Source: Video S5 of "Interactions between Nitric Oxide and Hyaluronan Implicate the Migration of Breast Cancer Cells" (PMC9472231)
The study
The authors examine how nitric oxide reacts with hyaluronan (hyaluronic acid, HA), a polymer of the extracellular matrix, and test what the two do to attachment, intracellular nitric oxide and migration of two triple-negative breast cancer cell lines, MDA-MB-231 and HCC1806.

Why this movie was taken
It is the untreated control of a wound healing assay on HCC1806 cells transfected with iNOS, an enzyme that produces nitric oxide; companion movies show the same cells with 100, 500 or 1000 µg/mL HA. Cells were grown overnight in a two-well silicone insert; removing it left a cell-free gap (not a cut wound). They were then kept in serum-free medium at 37 °C with no chemoattractant gradient. Single panel, greyscale, from an IncuCyte live-cell imager; no fluorescent marker is shown. Frames are about 2 h apart, with the clock printed at lower right (0 to 22 h). Field 2.75 x 2.43 mm; scale bar 800 µm.

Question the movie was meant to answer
How do untreated iNOS-transfected HCC1806 cells behave around the gap over 22 h, and does the gap area change?

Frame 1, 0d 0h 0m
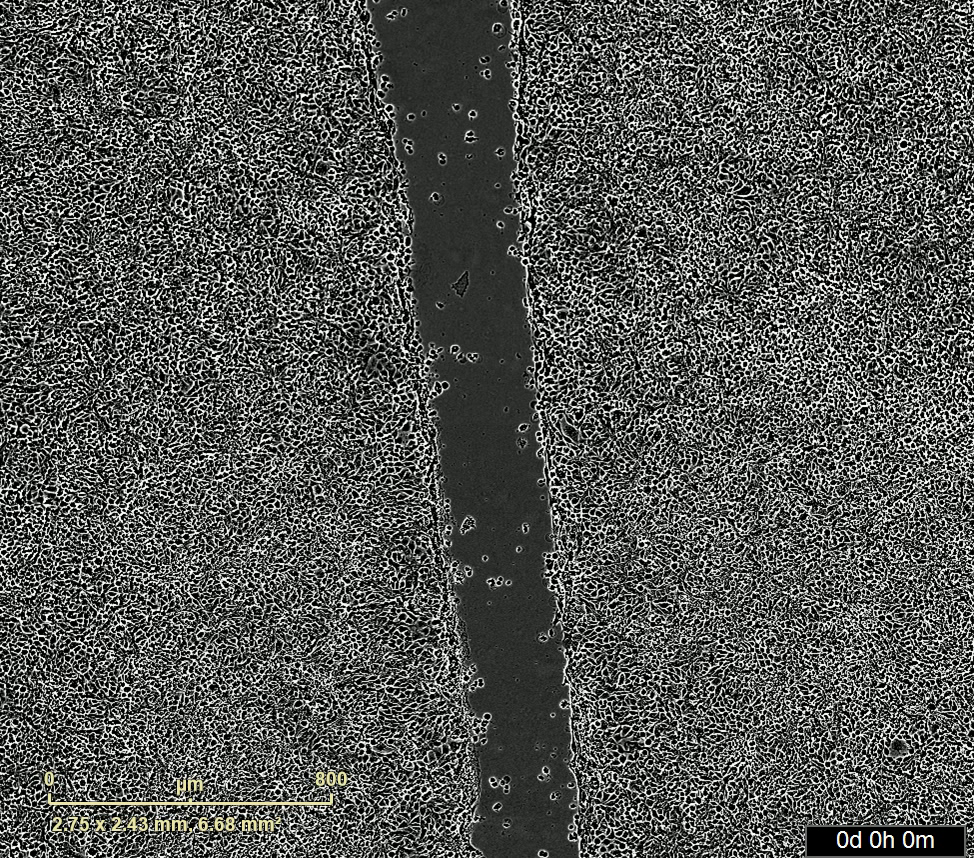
Two confluent sheets of HCC1806 cells, a triple-negative breast cancer line of epithelial origin, face each other across bare substrate where the insert's wall kept cells out. Because the insert was lifted rather than the sheet cut, the border cells have lost no neighbours to a blade; they have simply gained a free edge. In other epithelial sheets, that edge releases contact inhibition: border cells extend Rac- and actin-driven lamellipodia, grip the substrate through integrins and pull followers along through cell-cell junctions. Without serum or a chemoattractant gradient, any closure here should depend mostly on free space and the cells' own motility, with proliferation probably reduced. Transfected iNOS would make nitric oxide from arginine, which can alter adhesion and migration in a dose-dependent way, but neither enzyme nor NO is visible here. With no HA added, this is the baseline for the HA-treated movies.

At time zero migration has not visibly begun. Cells are tightly packed right up to nearly straight margins, with no broad lamellipodia resolved, and the gap tapers from roughly 400 to 280 µm. Small round cells, single or clustered, sit in it, probably loosened when the insert came off; their rounding suggests weak attachment, though some may be dying. A few in the gap look more spread.

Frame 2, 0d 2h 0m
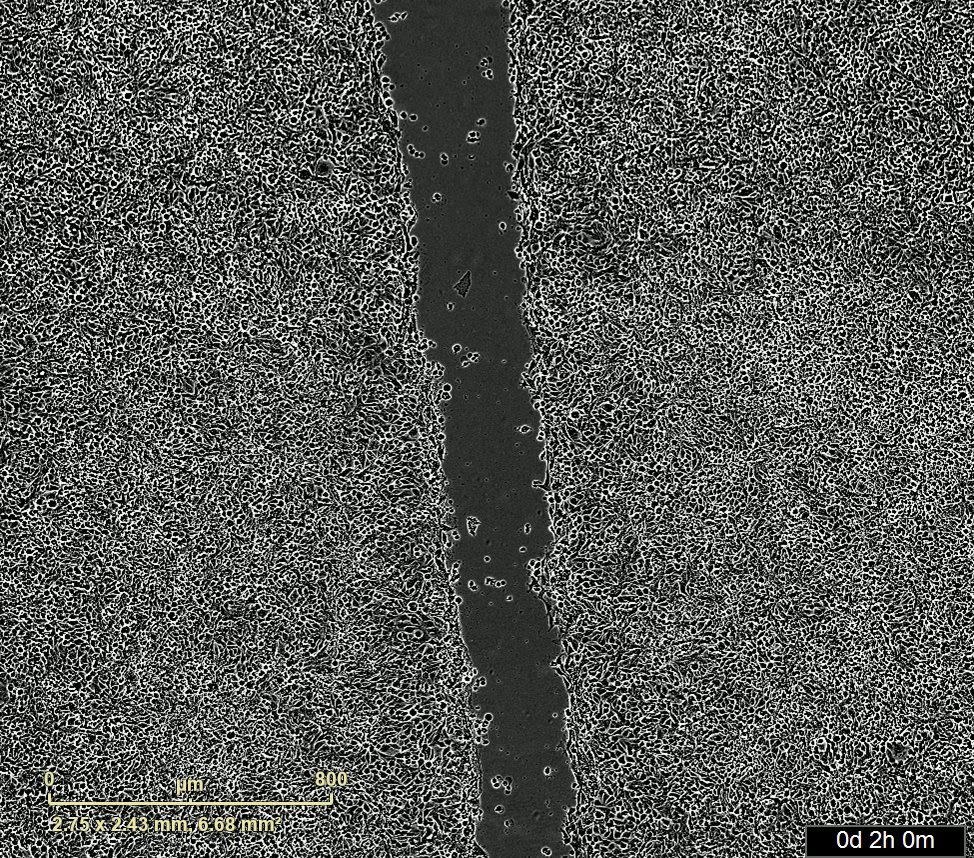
The border cells of both sheets have begun to move into the free space, but only slowly so far: the gap narrows by about 17 µm on average and by roughly 5 to 30 µm at most levels, or about one cell width shared between two margins. The advance is uneven. The nearly straight borders, shaped by the insert wall, have become scalloped, with small groups of cells bulging forward beside stretches that barely moved. That pattern suggests cells still joined to their neighbours, with local groups gaining grip sooner. Relaxation of the crowded sheets may add to active crawling; two hours is too short for division to explain much of it. On one border a cell extends a thin, bent process into the gap, but broad lamellipodia are still not resolved.

Most rounded cells in the gap remain near their earlier places without spreading, so they contribute little to closure. The larger, flatter cell in the gap also stays put, so the narrowing comes from the sheets.

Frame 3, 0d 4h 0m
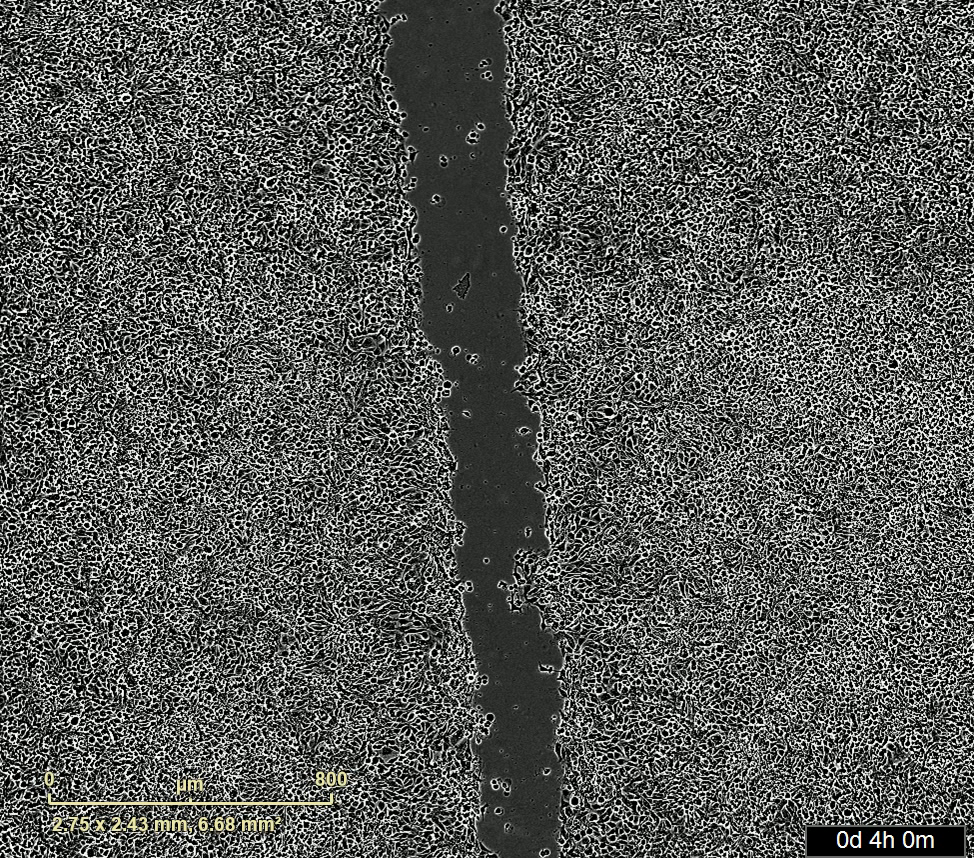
The sheets keep closing the gap, but now one group from the more advanced margin is pulling ahead. A block of cells about 150 µm across has pushed roughly 50 to 110 µm into the free space, leaving about 105 to 150 µm to cross in front of the block and only about 70 µm from the rounded cells strung at its tip. It grew from a small bulge already present at 2 h and stays continuous with the sheet, and many cells behind it lie stretched toward the gap. This fits a migration finger, in which front cells probably pull followers through their junctions. The rounded cells at its tip lay just ahead of it at 2 h, so it has probably caught up with them.

Elsewhere the margins gain only about 10 to 50 µm and some stretches barely move, so progress depends on local grip more than on a uniform push. Below the finger, a border cell reaches out a branched process.

A spread cell near the opposite margin is no longer isolated; that advancing sheet probably absorbed it, though detachment is possible. The larger flat cell stays put.

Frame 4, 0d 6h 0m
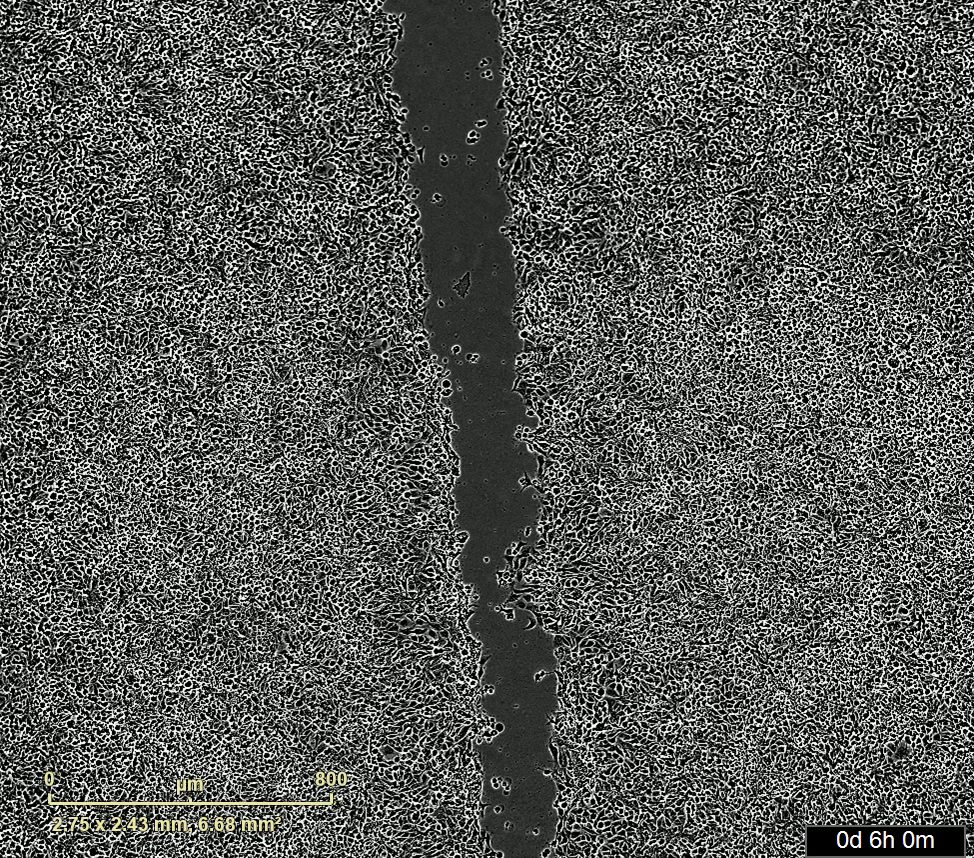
The finger keeps leading closure and now nearly bridges the gap, with about 50 µm separating its tip from the opposite sheet, which bulges roughly 30 µm forward to meet it. The finger's front is loosening: elongated cells with spaces between them replace part of the compact block, and a crescent-shaped cell sits on its lower flank, possibly spreading a lamella. Front cells are probably pulling harder than their junctions can hold, though the stretched cells behind remain continuous with the sheet.

Elsewhere the two margins together gain only about 15 to 35 µm. On the finger's side, a border cell with several pointed processes has stepped about 45 µm out, and the margin has caught up with a rounded cell lying ahead of it. Free rounded cells and the large flat cell mostly hold position.

The branched process I described below the finger now looks more like a small cell tethered to the border by a thin strand.

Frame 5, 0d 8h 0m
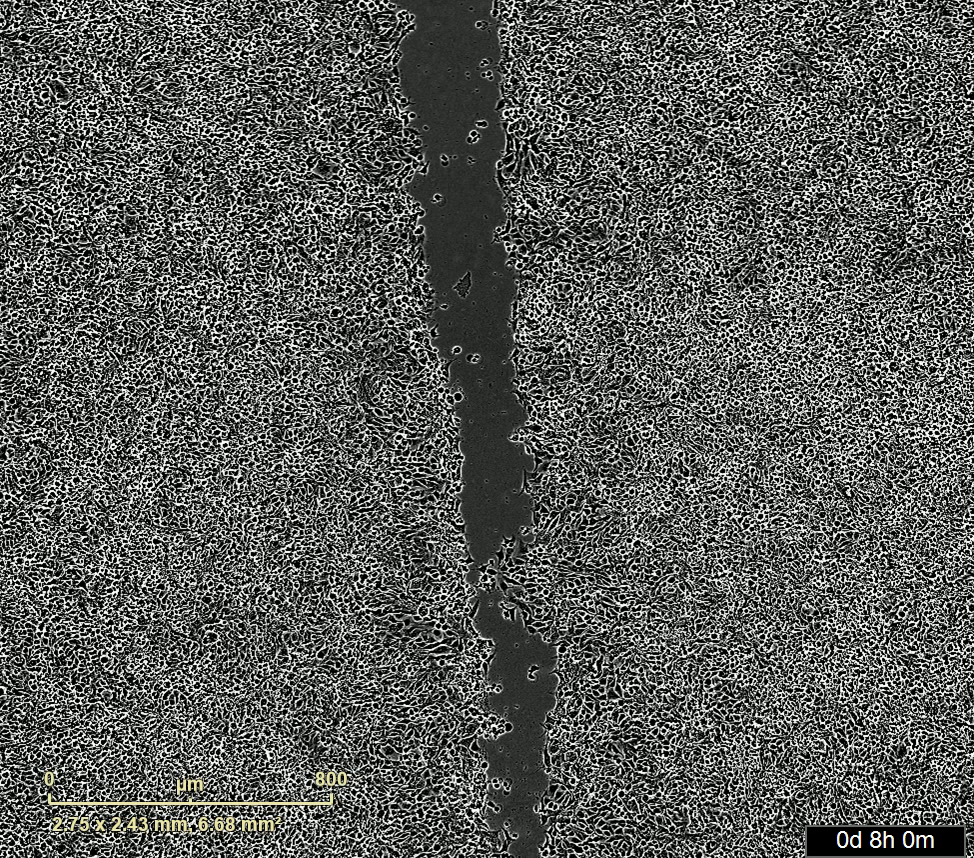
The finger's front cells have now reached the opposite sheet, forming the first bridge and splitting the gap into two openings. A small pocket of bare substrate remains beside the contact, so the sheets touch only at scattered points; whether they have formed junctions cannot be seen. Several bridge cells are elongated, with flat, thin areas that are probably spread lamellae, and looser spacing persists behind them. This supports stretching by traction from the front. The crescent-shaped cell is no longer distinct, as cells have filled in that flank.

Away from the bridge, the margins together gain roughly 20 to 70 µm, most near the lower end. The border cell with pointed processes now lies elongated along its margin rather than leading a new finger. The tethered small cell has changed shape and seems to have lost its strand without joining the sheet. The large flat cell and most free rounded cells still contribute little.

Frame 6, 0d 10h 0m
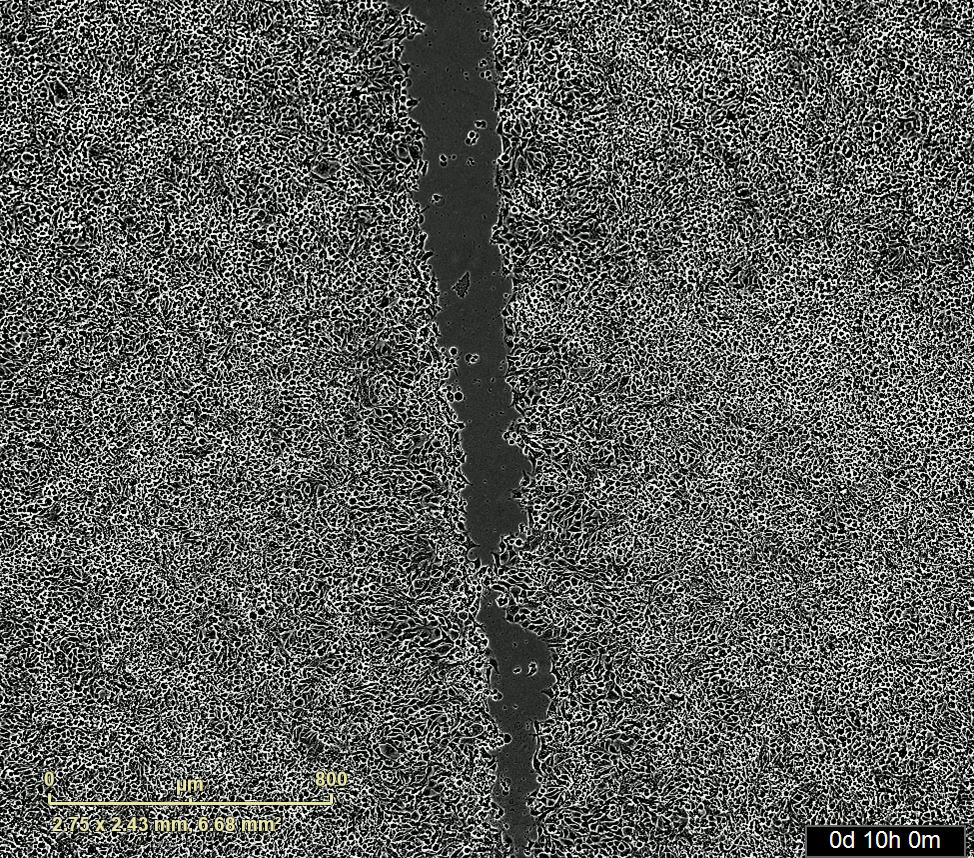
The two sheets are consolidating their first bridge. Cells have filled the bare pocket beside the initial contact, and a continuous band of elongated cells, lying mostly across the former gap, now replaces the loosely spaced front. This suggests the bridge cells have gained stable footing, and junctions may be forming, though they cannot be seen. The bridge has hardly thickened, so the sheets are not yet zipping shut quickly from its ends. A flattened cell on the opposite margin spreads into the upper opening beside it.

Most gain still comes from the margins. The lower opening narrows by roughly 50 to 70 µm near its end, where the sheet has reached several free rounded cells. The upper opening narrows by about 20 to 35 µm at most levels. Behind the bridge's upper flank, cells look larger and more loosely packed, consistent with crowded cells spreading as the border advances. The large flat cell stays put, and the previously tethered cell remains outside the sheet.

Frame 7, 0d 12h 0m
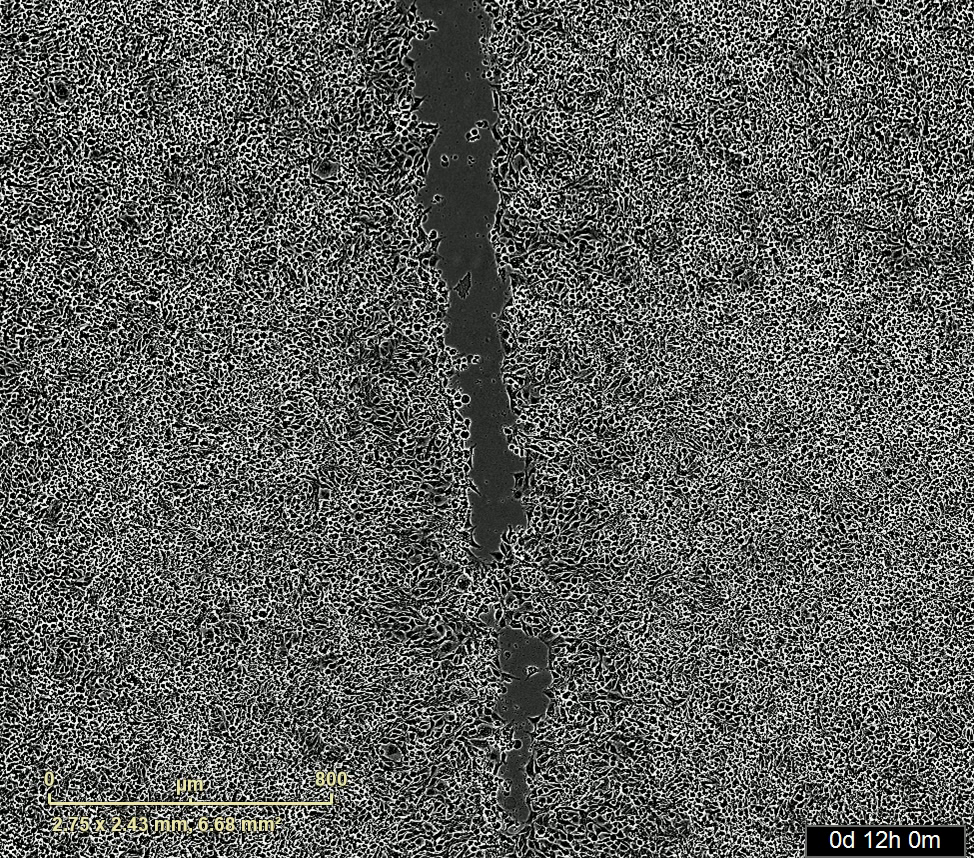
The sheets are now zipping together from the bridge, something they had barely begun at 10 h. The bridge thickens from roughly 70 to 180 µm, almost entirely toward the lower opening; its upper flank hardly moves. Below it, the narrow wedge between finger and opposite sheet has filled, where cells had only a short distance to cross, leaving a small grey patch that could be bare substrate or a thinly spread cell. Border cells pinch the lower opening into two pockets but have not sealed it: beside a round cell, a channel of bare substrate about 30 µm wide still joins them. The sheets have met near the field's lower end.

The upper opening narrows more slowly, by about 10 to 50 µm at most levels. The advancing sheet has reached a pair of free rounded cells and nearly reached the large flat cell, so both meet the margin without having migrated. In the larger pocket, a border cell extends a pointed process toward rounded cells still lying there. Closure now probably depends on short-range crawling and new cell contacts; no contractile actin ring can be inferred.

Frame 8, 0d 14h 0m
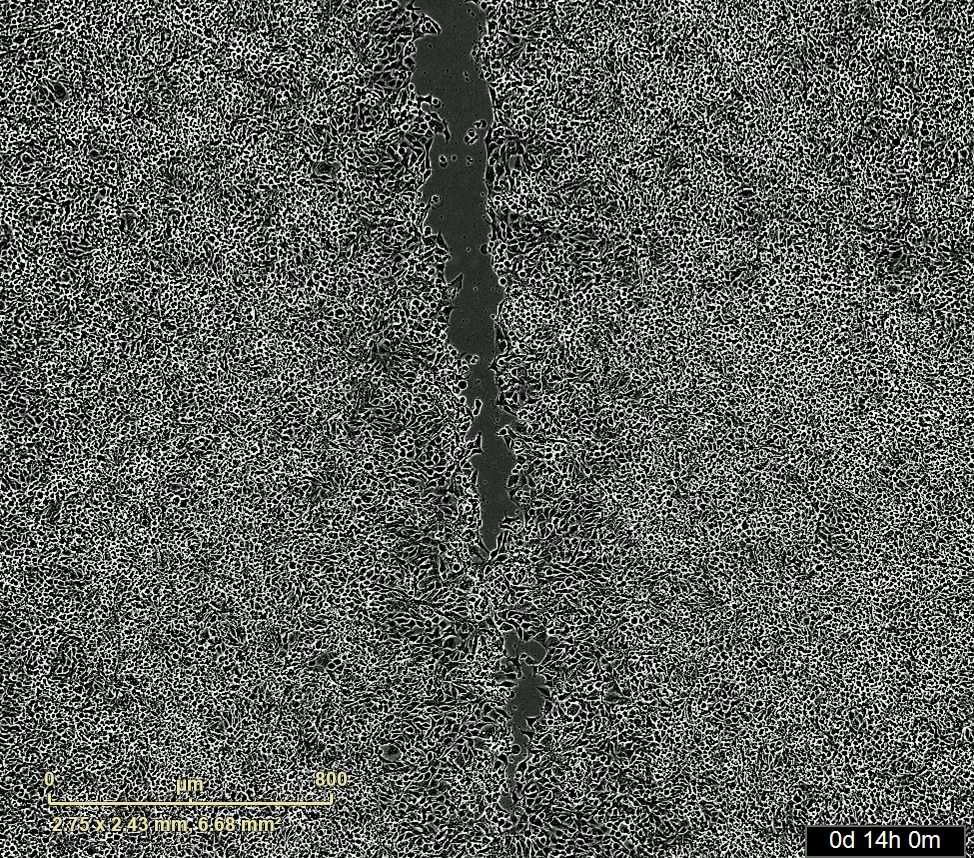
The two sheets are now closing the gap mainly by narrowing from both margins and filling the small spaces, as border cells in many places need only cross a few cell widths to touch opposing cells. Below the bridge, the lowest pocket has shrunk to a slit roughly 20 to 30 µm wide that ends in a small patch, and cells crossing the larger pocket nearly divide it. The channel between these two spaces stays open but narrows as a border cell reaches across with a thin process, so this level is closing slowly even though the margins lie close together.

Above the bridge, the sheets narrow the opening by about 15 to 45 µm at most levels and up to about 65 µm at some. Pointed processes and small cell groups leave only about 50 µm at a new constriction, with a second narrowing above it. The bridge's upper flank advances only slightly, by about 20 µm, so zippering remains secondary there.

The large flat cell now touches the approaching sheet after shifting perhaps 20 µm toward it; new adhesion could have pulled it, though its own crawling is possible.

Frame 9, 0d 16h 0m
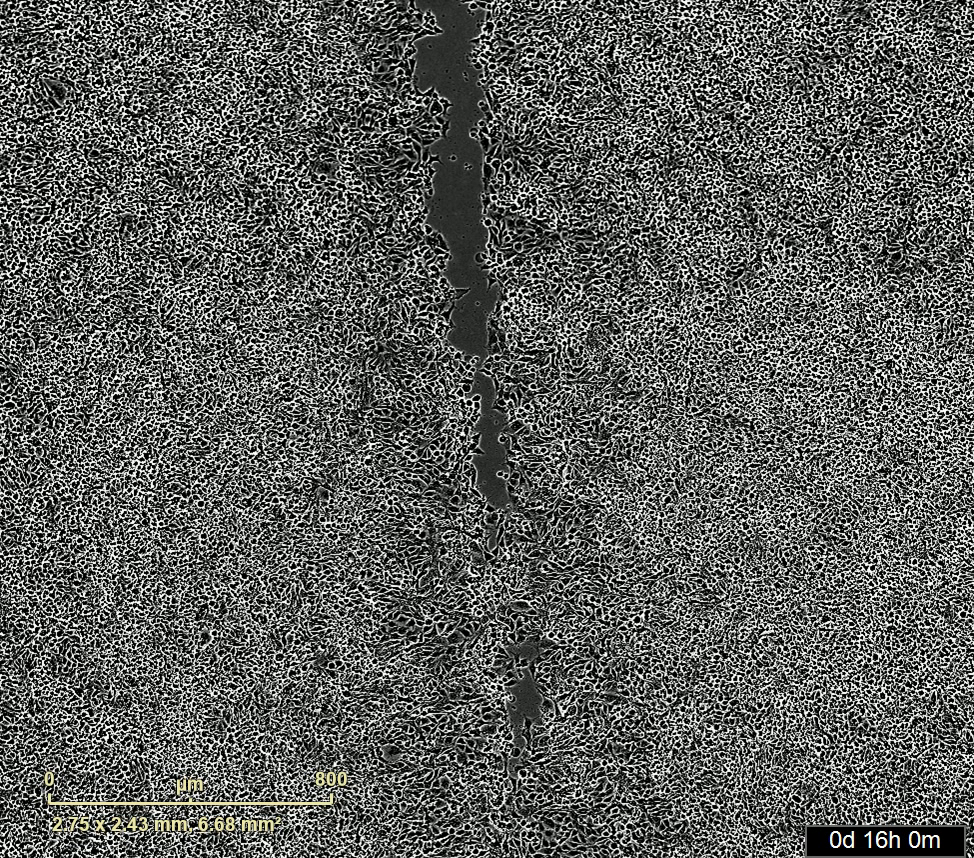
The sheets are now zipping upward as well: cells fill the narrow wedge above the bridge, carrying its upper flank forward by roughly 100 to 130 µm and leaving a thin sliver that could be bare substrate or a flattened cell. The stretch they filled was only about 35 to 90 µm wide at 14 h. This flank had been slow before, so its sudden advance suggests that distance was the limit: once opposing borders lie within a few cells of each other, contact can follow quickly. Cells just behind this front look large and loosely packed, probably spread by traction into the new space.

Higher up, border cells at the second narrowing have met or nearly met, beginning to split the upper opening, while the 50 µm constriction below it narrows but stays open. Still higher, where the gap is widest, the margins together gain only about 10 to 35 µm. Pointed processes still reach out from border cells there.

Below the bridge, the upper pocket shrinks markedly, but the larger pocket and its narrow tail persist.

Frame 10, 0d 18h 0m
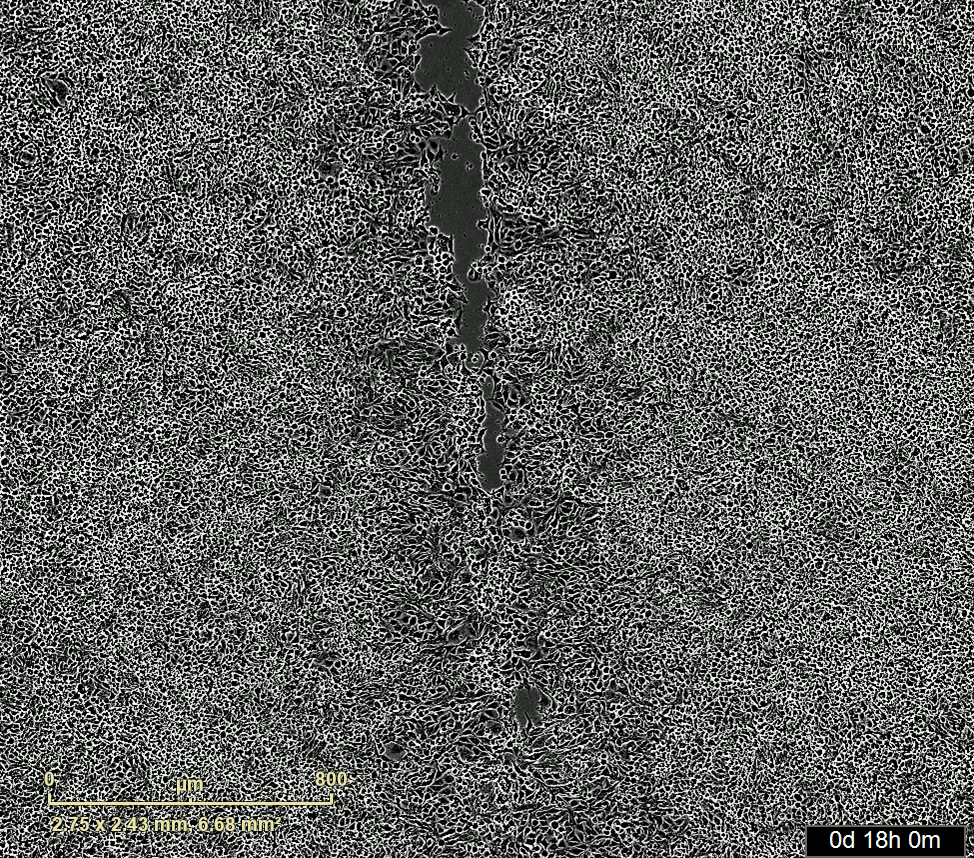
The two sheets are breaking the remaining gap into smaller openings. Near the top of the field, where the gap had stayed widest, border cells now meet or nearly meet at a new neck that was about 85 µm wide at 16 h. The contact I called uncertain at 16 h now holds and has thickened to about 70-80 µm. A round, flat cell sits within it and probably helped span the last distance.

Between these contacts the margins together gain about 10 to 45 µm. The border cell with the pointed process no longer stands out alone, because its neighbours have caught up. Some cells behind the margin look polygonal and loosely spaced, as expected if they are being pulled forward.

Just above the first bridge, cells fill another 50 µm or so of the wedge and the sliver is gone, while the 50 µm constriction stays open. Below the bridge, one pocket roughly 65 by 100 µm remains; its tail has closed. The tissue behind shows no seam, though junctions cannot be seen.

